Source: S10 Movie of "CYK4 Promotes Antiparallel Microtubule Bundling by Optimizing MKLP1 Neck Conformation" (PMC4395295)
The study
Centralspindlin is a complex of two kinesin-6 subunits (MKLP1; ZEN-4 in C. elegans) and two non-motor subunits (CYK4; CYK-4 in C. elegans) that acts in cytokinesis. The authors use high-speed atomic force microscopy (HS-AFM), FRET and in vitro assays to ask how CYK-4 affects ZEN-4.

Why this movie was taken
To follow the parts of a single complex over time. No cells are filmed: the sample is purified, bacterially expressed C. elegans Z775mAG/C120 (full-length ZEN-4 tagged with monomeric Azami Green, plus CYK-4 residues 1–120) on mica in buffer. Left: height above the mica, in orange (brighter is higher). Right: the same frame in grey with the authors' domain assignment in pseudocolour, not fluorescence: yellow, ZEN-4 motor domains; cyan, neck globular mass; magenta, ZEN-4 coiled coil and flexible tail; green, ZEN-4 C-terminal domain plus mAG; red, CYK-4 coiled coil. Uncoloured objects and the coloured lower-left corner triangle are not explained in the text available. Clock in seconds; 140 ms per frame; each panel about 60 × 60 nm (from the matching figure).

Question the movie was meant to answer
How are the parts of the complex, in particular the two motor domains, arranged relative to each other over time, and is this related to CYK-4?

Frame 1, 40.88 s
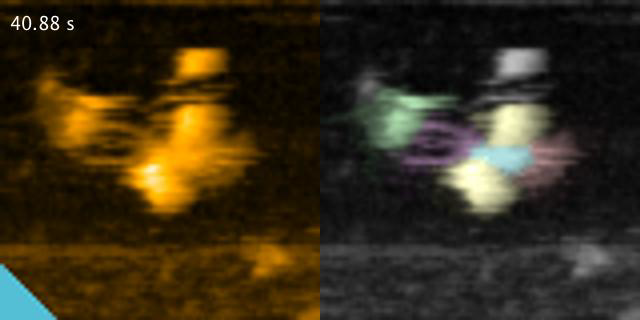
The system is a minimal centralspindlin core: two ZEN-4 kinesin-6 chains held together with two CYK-4 N-terminal fragments, expected as a 2:2 assembly. In dividing cells, the full complex bundles antiparallel microtubules at the central spindle, and CYK-4 helps activate RhoA for furrowing. Residues 1–120 keep the ZEN-4-binding part and coiled coil but lack the C1 and GAP domains, so this movie probes architecture rather than signalling. CYK-4 binds near ZEN-4's unusually long neck, which links each motor to the dimerising coiled coil. Part of that neck is reported to fold into a globular domain even without CYK-4, holding the two heads about 13 nm apart, and CYK-4 is reported to reconfigure the heads (PMC7876049). The question is what CYK-4 adds: a different average spacing, or a tighter hold on the motors.

At the start, the motors sit apart on opposite flanks of the neck mass, their centres roughly 13-14 nm apart, and one stands taller, perhaps because it rests differently on the mica. The CYK-4 coiled coil projects from the neck roughly opposite the ZEN-4 coiled coil and tail, which leads to the C-terminal domain with mAG. The tail is low, streaky and looped, suggesting thin, mobile chain moving between scan lines. The motor–neck boundaries are the authors' assignment, since height alone runs continuously across them. An unassigned particle lies beyond one motor. One frame cannot show whether this separation is stable.

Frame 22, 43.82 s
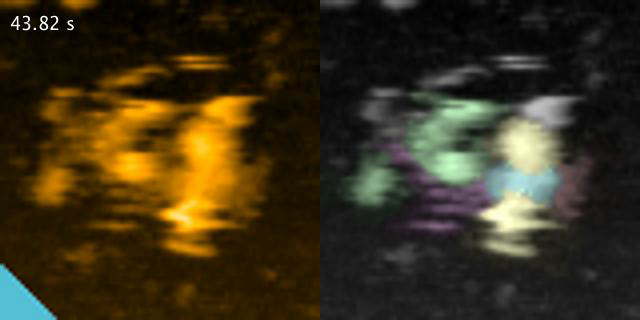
The motor pair stays gathered around the neck while the far end of ZEN-4 roams, so the complex looks like a fairly compact head on a flexible leash. The two motors remain on opposite flanks of the neck mass. Their centres fluctuate between about 11 and 16 nm, narrowest near 42.4 and 43.26 s and widest near 41.16 and 42.70 s, without swapping sides or parting widely. The CYK-4 coiled coil keeps projecting away from the ZEN-4 tail. The taller motor breaks into scan-line streaks at 42.70 s, recovers, and does so again at 43.82 s, so it is probably shifting during the scan and is held only loosely by the mica.

The C-terminal domains with mAG, drawn as one mass at first, repeatedly separate by roughly 15 nm and merge again. In the last half second one appears much nearer the motors, so the tail probably lets the two ends diffuse separately, although individual domains cannot be tracked securely.

This fits a neck that limits motor spacing, but mica adhesion could contribute. Since ZEN-4 heads are reported to sit about 13 nm apart without CYK-4 as well (PMC7876049), the average spacing by itself cannot be credited to CYK-4.

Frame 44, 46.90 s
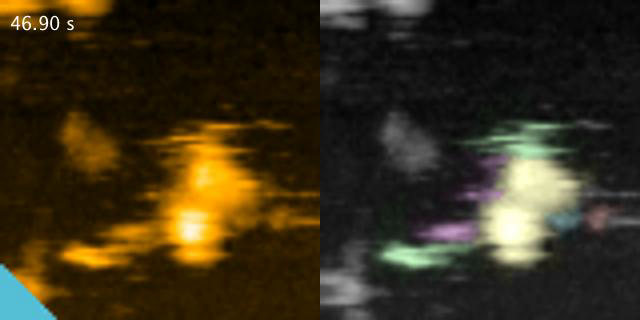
The two motors spread and draw together repeatedly while the neck shifts in and out of the gap between them, so the head of the complex flexes without coming apart. Their centres range over roughly 12-17 nm. They are widest near 43.96 s, when both are scanned as streaks, and again near 16 nm at 45.78 s, when the taller motor swings about 8 nm to the CYK-4 side of a large neck mass and is back one frame later. Only after 46.62 s do they close, from about 15 to 11 nm. The line joining them turns little overall, so this close pose comes from shortening rather than from swinging round the neck. The assigned neck lies between the motors at 45.50 and 46.20 s, sits toward CYK-4 at 44.52 and 46.34 s, and ends as a small patch on that side. The neck therefore seems to act as a flexible joint, which the motors may partly cover.

The CYK-4 coiled coil still points away from the ZEN-4 tail, though at the end it is a small spot on a streaked line, probably moving during the scan. The tail ends as two strands leading to C-terminal domains nearly 30 nm apart. That pairing is tentative: a similar particle, almost unmoved, is assigned as C-terminal at 45.92 s but left unassigned at 46.90 s.

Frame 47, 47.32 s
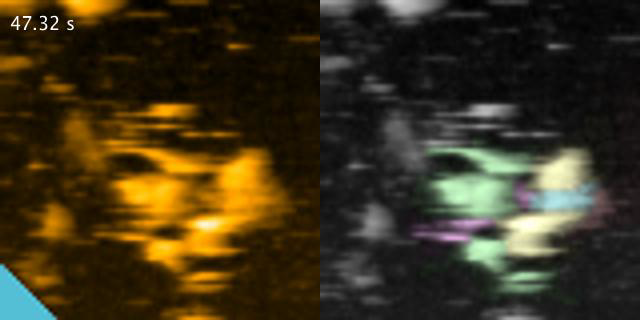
The head of the complex flips quickly between arrangements, with the motors still tethered around the neck. Their spacing reopens from about 10 nm to 12–13 nm and stays there. The neck mass reappears between them at 47.04 s, lies mainly to one side at 47.18 s as the motor pair pivots, and is back between them at 47.32 s. The side-by-side pose was therefore one reversible state of a flexible but length-limited joint, not a lasting rearrangement. The CYK-4 coiled coil stays beside the neck, away from the ZEN-4 tail.

The taller motor loses its clear height lead by 47.18 s and ends cut into uneven bands, so it probably loosened from the mica and moved during the scan.

The C-terminal assignment now covers several patches near the motors, more than the two domains expected. Mobile domains may have been scanned repeatedly, or neighbouring protein included; the stationary outlying particle is assigned C-terminal at 47.18 s, then dropped.

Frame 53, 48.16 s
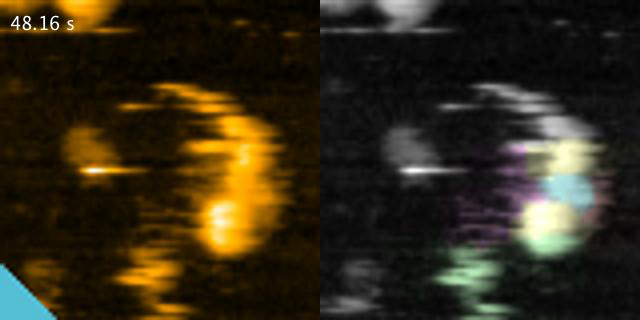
The two motors settle back onto opposite flanks of the neck, while the ZEN-4 tails and C-terminal ends keep moving. Motor centres stay about 12-14 nm apart. The neck mass lies mostly between them, apart from a shift toward the CYK-4 coiled coil at 47.88 s. That strengthens the case for a pivoting joint that limits motor separation, although CYK-4's part is untested here. In that frame the more distant motor is coloured as C-terminal, yet it occupies the same place before and after, so exchange is unlikely; an overlapping domain or inconsistent labelling is likelier.

The taller motor regains its height lead and is compact again at 48.16 s. Its looser state was therefore transient.

The tail becomes a faint, streaked haze by 47.74 s, probably because flexible chain moves during scanning. One C-terminal region ends against the taller motor and another about 16 nm away, nearer the expected pair, though the contact need not be binding. A curved, roughly 20 nm strand beyond the other motor remains unassigned; it could be tail or neighbouring protein.

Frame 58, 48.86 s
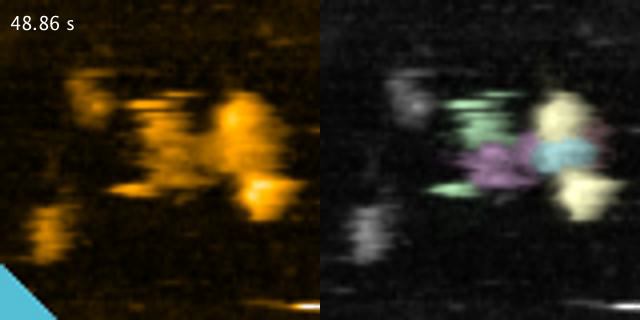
The motor pair holds a slightly wider pose, about 14-15 nm, while one motor swings round the neck. The spacing changes little, from about 15 nm at 48.30 s to 14 nm at 48.44-48.58 s and 15 nm again by 48.86 s, inside the range this complex has already shown. The motor that had stood taller swings by about 8 nm from the tail side of the neck at 48.58 s to the CYK-4 side at 48.86 s, narrowing its junction with the neck, while the other stays nearly fixed relative to the outlying particle. The neck mass stays between them, so the joint lets a motor pivot around the neck at almost constant distance.

The C-terminal contact with the swinging motor was brief. The assigned domain overlaps the neck-motor junction at 48.30 s, touches the motor's outer side at 48.44 s, stands clear at 48.58 s, touches again at 48.72 s and is gone by 48.86 s, suggesting chance collisions rather than stable docking. The tail then gathers beside the neck, with C-terminal patches about 13-15 nm apart. The unassigned curved strand vanished within one frame, so it was probably mobile tail or passing protein. CYK-4's coiled coil keeps its side throughout.

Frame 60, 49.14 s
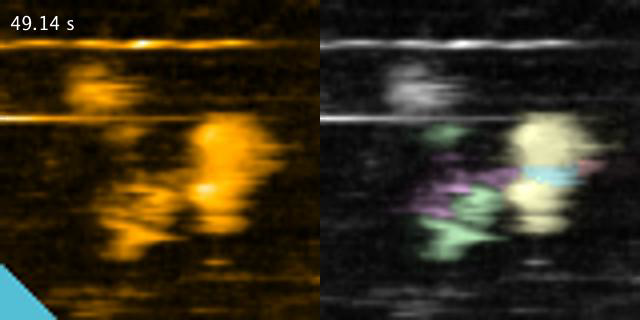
The motor pair closes again, so the wider pose of the swung motor lasts only briefly. Between 48.86 and 49.00 s, the taller motor swings about 8 nm back to the tail side of the neck. Motor spacing falls from about 15 nm to 12 nm, then reaches about 13 nm at 49.14 s. The other motor hardly moves at first; then both shift a few nanometres together, without a matching shift in the outlying particle, suggesting the whole head can slip on the mica. The assigned neck mass shrinks to a small patch, then a thin band between the motors, perhaps because they partly cover it.

The taller motor is tallest at 49.00 s but banded at 49.14 s, probably from movement during scanning, although bright scan-line streaks suggest some tip disturbance. The tail again scatters, with three C-terminal patches where two domains are expected, one beside the taller motor. An unassigned particle near the tail disappears after 48.86 s and could have been either a mobile domain or loose protein. CYK-4's coiled coil, barely marked at 49.00 s, reappears as a short stub opposite the tail.

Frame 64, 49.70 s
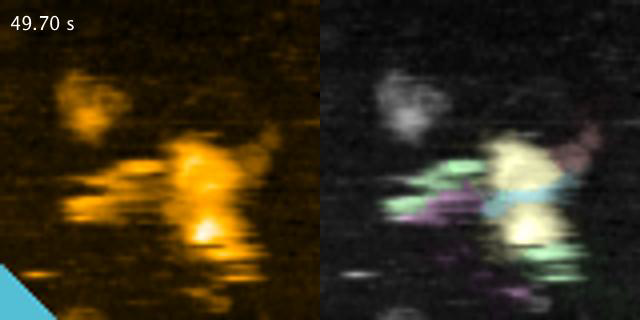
The head pivots again and mostly returns within about half a second, and this time the neck shows as an elongated element rather than a round mass. The motor axis turns by roughly 60-70° up to 49.42-49.56 s, then comes back to within about 20° of its starting direction at 49.70 s. Motor spacing rises briefly to about 15 nm, then falls back to 12-13 nm, so the joint allows large rotations while still limiting separation.

As the motors turn, the neck emerges as a ridge roughly 10 nm long, running from the CYK-4 coiled coil toward the taller motor, then lies between the motors again. This supports the earlier idea that the motors sometimes hide it. CYK-4's coiled coil then stretches out as a low arm opposite the tail, its clearest view recently.

The taller motor regains its compact height, but a streaked C-terminal patch now touches its outer side, about 25 nm from the other. Unassigned material briefly links the other motor toward the outlying particle, then disappears, probably mobile chain or a passing contact.

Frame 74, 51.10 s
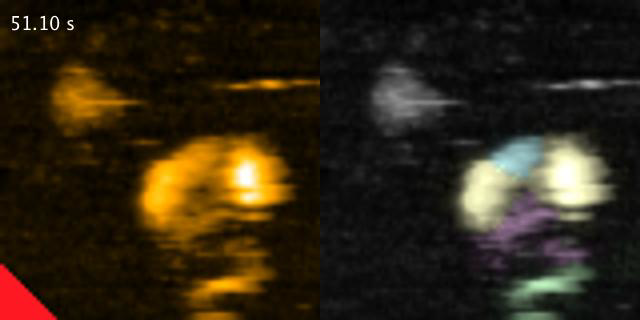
CYK-4's coiled coil is lost from view, probably because CYK-4 dissociates, and the motors open just afterwards. The motors first pivot from lying along one axis to nearly perpendicular, partly reversing at 50.68 s, while spacing stays around 11-15 nm and CYK-4 projects as a low arm opposite the tail. By 50.82 s CYK-4 is a low smear along the motors. At 50.96 s only a faint trace is assigned beyond a nub of neck, and at 51.10 s none is.

The corner marker changes at 50.96 s. The same change of marker appears in the authors' separate movie of this complex dissociating, so it probably flags their judgement that CYK-4 has come off. Spacing is still about 13 nm in that frame and reaches about 17 nm at 51.10 s, where the neck forms an arch joining the splayed motors, with a low gap beneath it on the tail side. Loss therefore comes first by one frame, as expected if CYK-4 had been restraining the head, although CYK-4 folded under the head or moving too fast to image is not excluded by so short a gap.

The tail swings round with the head, its C-terminal material gathering at the far end. A strand reaching the outlying particle at 49.98 s is gone by 50.40 s.

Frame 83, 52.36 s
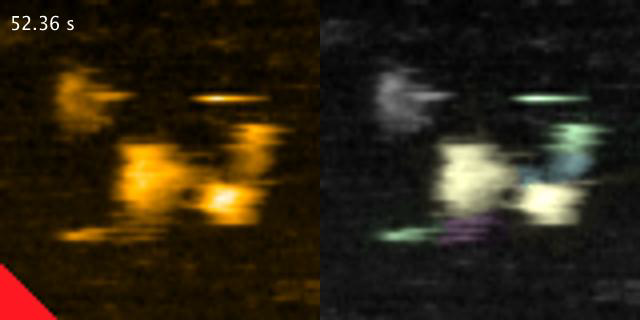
The motors now part well beyond their earlier range and the neck stops looking like a compact mass, so the head has entered a new, looser state. Spacing is about 18-19 nm at 51.24-51.38 s, then jumps to about 23 nm by 51.52 s, mainly because the lower motor moves outward, and stays at 22-23 nm through 52.08 s. Over this time the neck goes from a bridge to unassigned at 51.38 s, then to thin strands and diffuse, shifting material between the motors. By 52.36 s the taller motor has swung back to about 15 nm from its partner, so the two ZEN-4 chains probably remain joined.

CYK-4's coiled coil is not assigned anywhere in this interval, and the corner marker keeps its new state. Together with the wider motors this strengthens the idea that CYK-4 dissociated and the neck loosened. ZEN-4 filmed alone by the authors also opens occasionally to about 24 nm, so such spreads need no damage to the complex. Concealment of CYK-4 or disturbance by the tip remains possible. The hinge limit inferred earlier therefore applies only to the state with CYK-4 visible.

The C-terminal domains still roam, sometimes reaching the motors, and end on opposite sides of the head.

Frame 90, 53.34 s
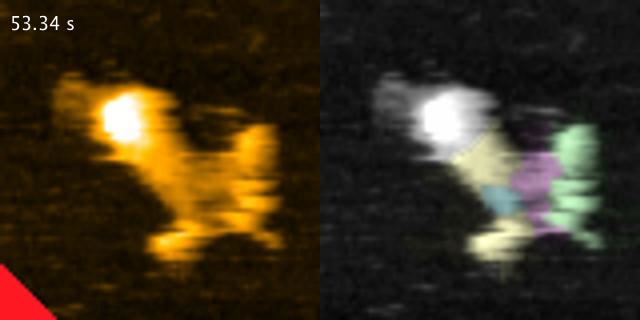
The motors reclose, then splay again around a visible junction, so the two ZEN-4 chains clearly stay joined in the loose state. Spacing falls from about 15 nm to 12 nm at 52.64 s, then climbs to about 18 nm at 53.06 s. The taller motor does the moving, swinging away from the tail while its partner stays nearly still. At 53.06 s both motors and the tail meet at a small neck patch in a three-armed shape, the taller motor held by a thin, low strand.

CYK-4's coiled coil is still unassigned, which fits dissociation. The neck nevertheless partly regathers, in keeping with the report that part of ZEN-4's neck folds into a globular domain without CYK-4 (PMC7876049). Without CYK-4 it probably fluctuates between compact and extended rather than simply unfolding.

The C-terminal domains sit about 16 nm apart at 52.92 s, then merge into one mass at 53.06 s. From 53.20 s a very tall, unassigned object abuts the stationary motor, probably another protein landing. No domains are assigned in that frame, and it could disturb later motor positions.

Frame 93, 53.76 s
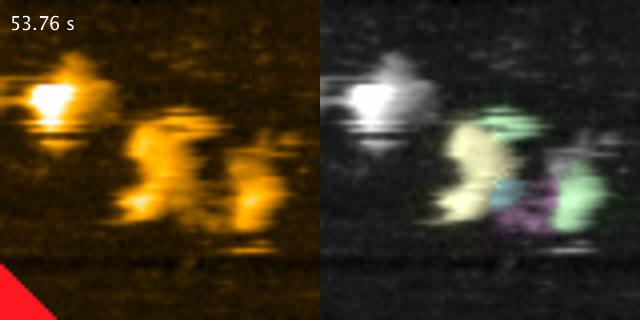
The tall neighbour lets go of the complex, and the two motors close up with CYK-4's coiled coil still unassigned. Through 53.62 s the object stays pressed against one motor, which looks drawn out toward it, while motor spacing holds near 13-14 nm, though the overlap blurs that motor's edge. By 53.76 s the object has jumped roughly 13 nm away, leaving a clear gap. The motors, about 11 nm apart, now touch, mainly because the free motor swings inward. The head survives the separation, supporting a passing protein in weak contact, although a tip disturbance crossing the motors at 53.62 s might have helped dislodge it.

The neck moves from between the motors to a small patch on the tail side. Close motors alone therefore cannot report CYK-4 binding: loosely tethered motors can meet by chance, and hidden CYK-4 remains possible.

The tail fans far outward at 53.62 s, then gathers back. C-terminal material ends about 18 nm apart, one patch against the motor the object left.

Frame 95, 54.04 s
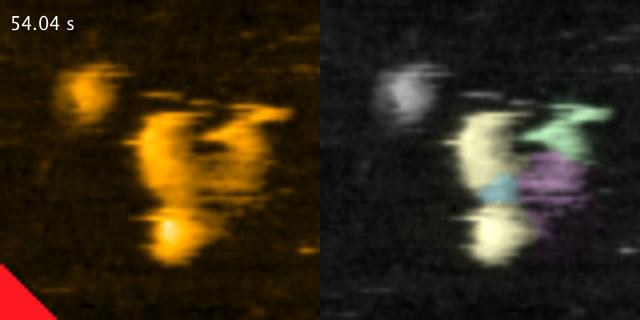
The head opens again at once, so the close pairing at 53.76 s was a chance meeting of loosely tethered motors rather than a return to the compact state. The free motor swings outward by about 8-9 nm within one frame, while its partner barely moves. Spacing rises from 11 nm to about 17-20 nm at 53.90 s, then settles near 15-16 nm. The neck first forms a low, narrow bridge, then a small, more continuous patch between the motors, so it probably stretches and partly regathers. CYK-4's coiled coil is still unassigned, which fits a neck freed from its constraint but cannot exclude hidden CYK-4.

The tall neighbour shrinks to a lower, rounder particle. It may have left or toppled, perhaps exposing a smaller particle beside it; the motors reopen without its contact.

The C-terminal patch touching the stationary motor comes away by 53.90 s, again suggesting no stable docking. The two C-terminal patches lie about 18 nm apart, then one merged region remains as the tail gathers beside the neck.

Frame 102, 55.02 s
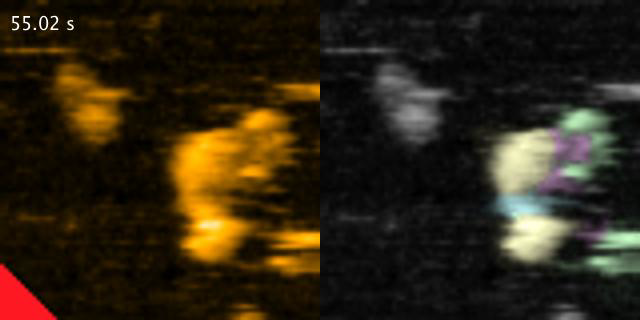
The head spends this second in a moderately open pose, so the loose state is not always widely splayed. Motor spacing stays near 13–16 nm, with a small, shifting neck patch mostly between the motors; at 54.32 s no neck is assigned, though height runs continuously between them. This overlaps the spacing seen with CYK-4 visible, so the range and frequency of wide opening say more about CYK-4 than any single distance. CYK-4's coiled coil remains unassigned.

From 54.74 to 55.02 s, both motors shift about 7 nm together toward the tail side while the outlying particle barely moves. The head probably slips on the mica as a joined unit.

The ZEN-4 C-terminal ends explore both sides of the head. One briefly bridges a motor and the neighbouring particle at 54.32 s. At 54.74 s tail material lies on opposite flanks, then gathers back on one side, with C-terminal patches at least 20 nm apart. That suggests independently mobile ends, although scan-line streaks make individual paths uncertain.

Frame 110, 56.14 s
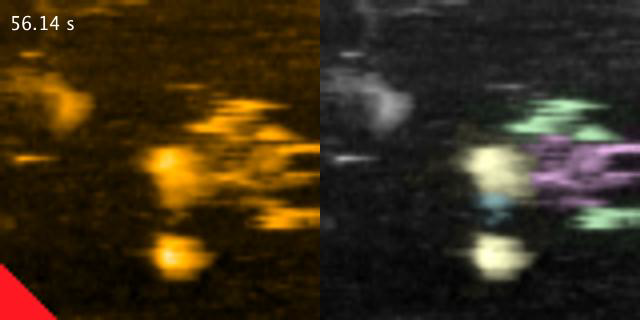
The free motor makes repeated excursions on a slack tether, so the moderate opening just before was only a pause in the loose state. It swings about 10 nm away within one frame, taking motor spacing from roughly 14 to 22 nm, while its partner stays nearly still. Spacing then appears near 11 nm at 55.44 s, 17-18 nm at 55.58-55.72 s, 13 nm at 56.00 s and 16-18 nm at the end.

The neck patch stays mainly beside the stationary motor. A narrow bridge joins the motors at 55.58 s, but gaps appear at 55.16 and 56.14 s. Since the motors re-approach after the first gap, the link is probably stretched chain too thin or mobile to image. CYK-4's coiled coil remains unassigned, consistent with its constraint being lost.

C-terminal material beside the free motor at 55.44 and 55.58 s is gone by 55.72 s, again suggesting passing contact. The 55.44 s patch lies near where that motor sits at 55.58 s, however, so it could be the motor caught mid-move, making the close spacing uncertain.

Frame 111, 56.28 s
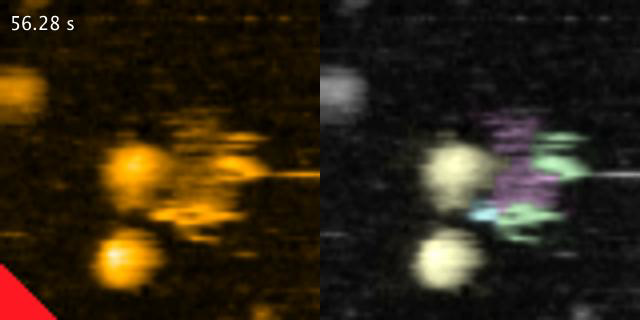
The motors stay about 16-17 nm apart with a low gap between them, so the wide opening at 56.14 s lasts at least one more frame. Both motors jump about 7-10 nm the same way, but this time the outlying particle moves by a similar amount. Most of this is therefore probably a shift of the scanned area, not the head slipping on mica. All three particles also look rounder and cleaner, so the change in motor shape need not be structural.

The ZEN-4 tail draws in toward the stationary motor, and its C-terminal patches come from about 20 nm to roughly 13 nm apart. This suits flexible chains that retract as easily as they extend.

The neck is now a small patch on the tail side, off the line between the motors. It runs straight into one C-terminal patch, so height alone cannot separate the two, and the connection to the free motor is not resolved. CYK-4's coiled coil remains unassigned, so the state still looks loose.

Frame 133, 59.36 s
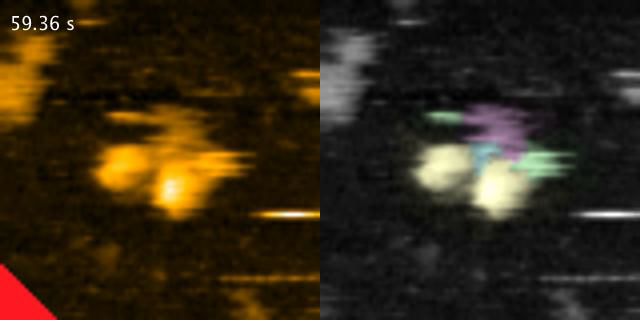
The free motor closes on its nearly stationary partner in the next frame, so the gap at 56.28 s was not a break between the two ZEN-4 chains. Spacing falls from about 16 nm to 11 nm at 56.42 s, then keeps opening and closing: about 11 nm at 56.70-56.84 s, 16 nm at 57.26 s, 9 nm at 57.40 s and 16-18 nm by 57.54-57.68 s. The free motor is often drawn into streaks, probably moving during the scan. At 56.98 s the mass where it had been is left unassigned and a different mass beside the tail is called the motor, so its identity is uncertain there. By 57.82 s it has swung roughly a quarter turn round its partner to the tail side and is compact again, and both motors meet the tail at a neck patch. It holds near 14-16 nm until about 58.66 s, then fluctuates between about 10 and 14 nm, ending near 11 nm.

The neck lengthens to a ridge of about 10 nm at 58.38 s, then shrinks to a small patch, suggesting it still partly extends and regathers. CYK-4's coiled coil remains unassigned, so this closing is not evidence of rebinding.

The C-terminal domains reach different sides of the head, at least 20 nm apart at 58.38–58.80 s. One then overlaps the free motor's outer side, possibly another passing contact.

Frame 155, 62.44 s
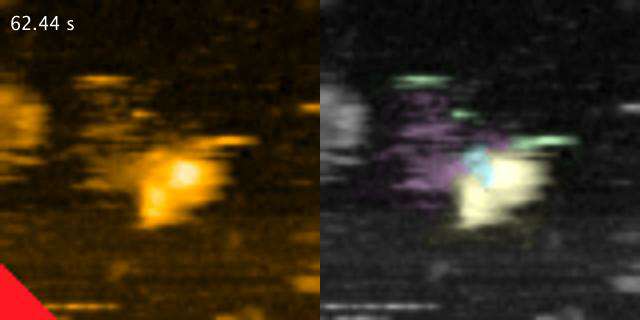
The two motors open once more, then stay pressed close in every later frame, so the loose complex can hold a compact pose longer than the brief contacts seen before. Spacing is already about 15 nm at 59.50 s, dips to about 12 nm, and is 15 nm again at 59.92 s with the neck bridging the motors. Between 59.78 and 59.92 s the motor axis turns by roughly 60° and the tail swings to a new side with it, too large a step to follow each motor's identity securely. Spacing then falls to roughly 8-11 nm from 60.34 s onward.

CYK-4's coiled coil remains unassigned, so rebinding is not shown. Motor-motor contact, mica adhesion or hidden CYK-4 could all prolong the closeness. No neck is assigned from 60.34 to 61.32 s, where the motors form one continuous ridge and probably cover it. It then reappears intermittently as a small patch on the tail side.

The ZEN-4 tail fans out mostly from one flank, probably as mobile chain. A tall C-terminal patch abuts one motor at 61.46-61.60 s but is gone by 61.88 s, another passing contact. C-terminal patches later lie more than 25 nm apart, sometimes outnumbering the two expected domains, so the ends still roam while the motors stay together.

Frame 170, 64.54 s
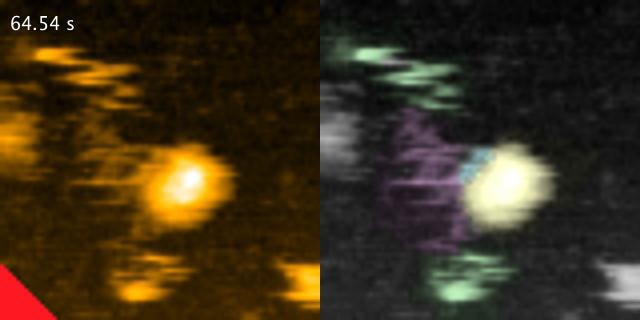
The motor pair opens again, then closes into a single mass in which two motors can no longer be told apart. The lasting closeness at 62.44 s was therefore reversible, not a locked state. The motors merge into one ovoid at 62.72 s, then part to about 12-14 nm through 63.84 s, with a small neck patch on the tail side bridging their junction. They draw back to about 8 nm at 64.12 s and form one tall, round body about 15 nm across at 64.54 s. One motor may rest partly over the other, or the head may have tilted up from the mica. CYK-4's coiled coil remains unassigned, so this compaction again cannot be credited to rebinding.

The ZEN-4 tails keep exploring independently of the motors. C-terminal material sits in one region at 62.72 s, brushes the lower edge of a motor at 63.14 s, and by 64.54 s lies in two regions roughly 40 nm apart on opposite sides of a fanned, streaky tail. If these are the two ends, this is their widest separation so far, so long flexible chains probably let them spread while the motors stay together.

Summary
Centralspindlin's ZEN-4 motors act as two heads tethered through an unusually long neck, with flexible tails carrying the C-terminal domains. CYK-4's N-terminal fragment binds near that neck. From 40.88 to about 50.8 s, the motors pivot and breathe, but their centres stay mostly 11-16 nm apart (mean about 14 nm) around a neck mass assigned in every frame. CYK-4's coiled coil usually projects opposite the tail. It becomes a low smear at 50.82 s, a faint trace at 50.96 s, when the corner marker changes, and is unassigned from 51.10 s, when the motors splay to about 17 nm. They reach about 23 nm by 51.52 s as the neck thins and becomes diffuse. Afterwards the head opens and closes repeatedly: about 12 nm at 52.64 s, 22 nm at 55.16 s, and mostly 8-11 nm from 60.34 to 62.44 s. It reopens to about 13 nm, then forms one rounded mass at 64.54 s. The motors' repeated return suggests that the two ZEN-4 chains stay joined. The C-terminal ends roam throughout.

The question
The movie answers much of this for one complex. While CYK-4's coiled coil is visible, the motors flank or pivot around a neck mass within a limited spacing (40.88, 48.86 s). After it disappears, the average spacing is unchanged at about 14 nm, but its spread more than doubles, from about 1.4 to 3.6 nm (51.52-52.08, 60.34-64.54 s). The assigned neck becomes smaller and is missing in almost a fifth of frames. This later behaviour resembles the authors' separate movie of ZEN-4 alone (about 13 nm on average, 3 nm spread, occasional openings to about 24 nm, neck missing in about a seventh of frames). Their dissociation movie of the same complex uses the same change of corner marker, so the authors probably regard 50.96 s as CYK-4 leaving. Part of ZEN-4's neck is reported to fold on its own and hold the heads about 13 nm apart, with CYK-4 restricting and reconfiguring them (PMC7876049). CYK-4 therefore seems to enlarge or stabilise the neck mass and steady the motors rather than set their mean distance. Limits remain: this is one transition, the tip or mica could contribute, and domain colours are assignments. In another CYK-4-bound complex the motors also lie in contact on one side of the neck for many frames, so close motors alone do not report CYK-4's state.

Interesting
1. *The neck partly regathers without visible CYK-4* (53.06, 54.04 s). ZEN-4's neck probably fluctuates between compact and extended forms, with CYK-4 favouring a larger, steadier one. Confidence is moderate: a neck mass also appears in most frames of ZEN-4 alone, but neck size here follows the authors' colouring. Compare single-molecule FRET across the neck with and without labelled CYK-4.

2. *The motors merge into a tall body about 15 nm across* (64.54 s). They could stack or pair directly, or the head could tilt up from the mica. Confidence is low. Test with other surfaces, lower tip force, nucleotide changes and motor-to-motor FRET in solution.

3. *The C-terminal regions separate by up to about 40 nm and touch the motors only briefly* (64.54; 48.30-48.86 s). Long, independent tails could let each end search for partners while the motors hold microtubules. Confidence is fairly high for mobility, but low for function and for the exact distance, since patches sometimes outnumber the two expected domains. Test with shortened tails, an untagged protein to check for mAG effects, and complexes bound to microtubules.

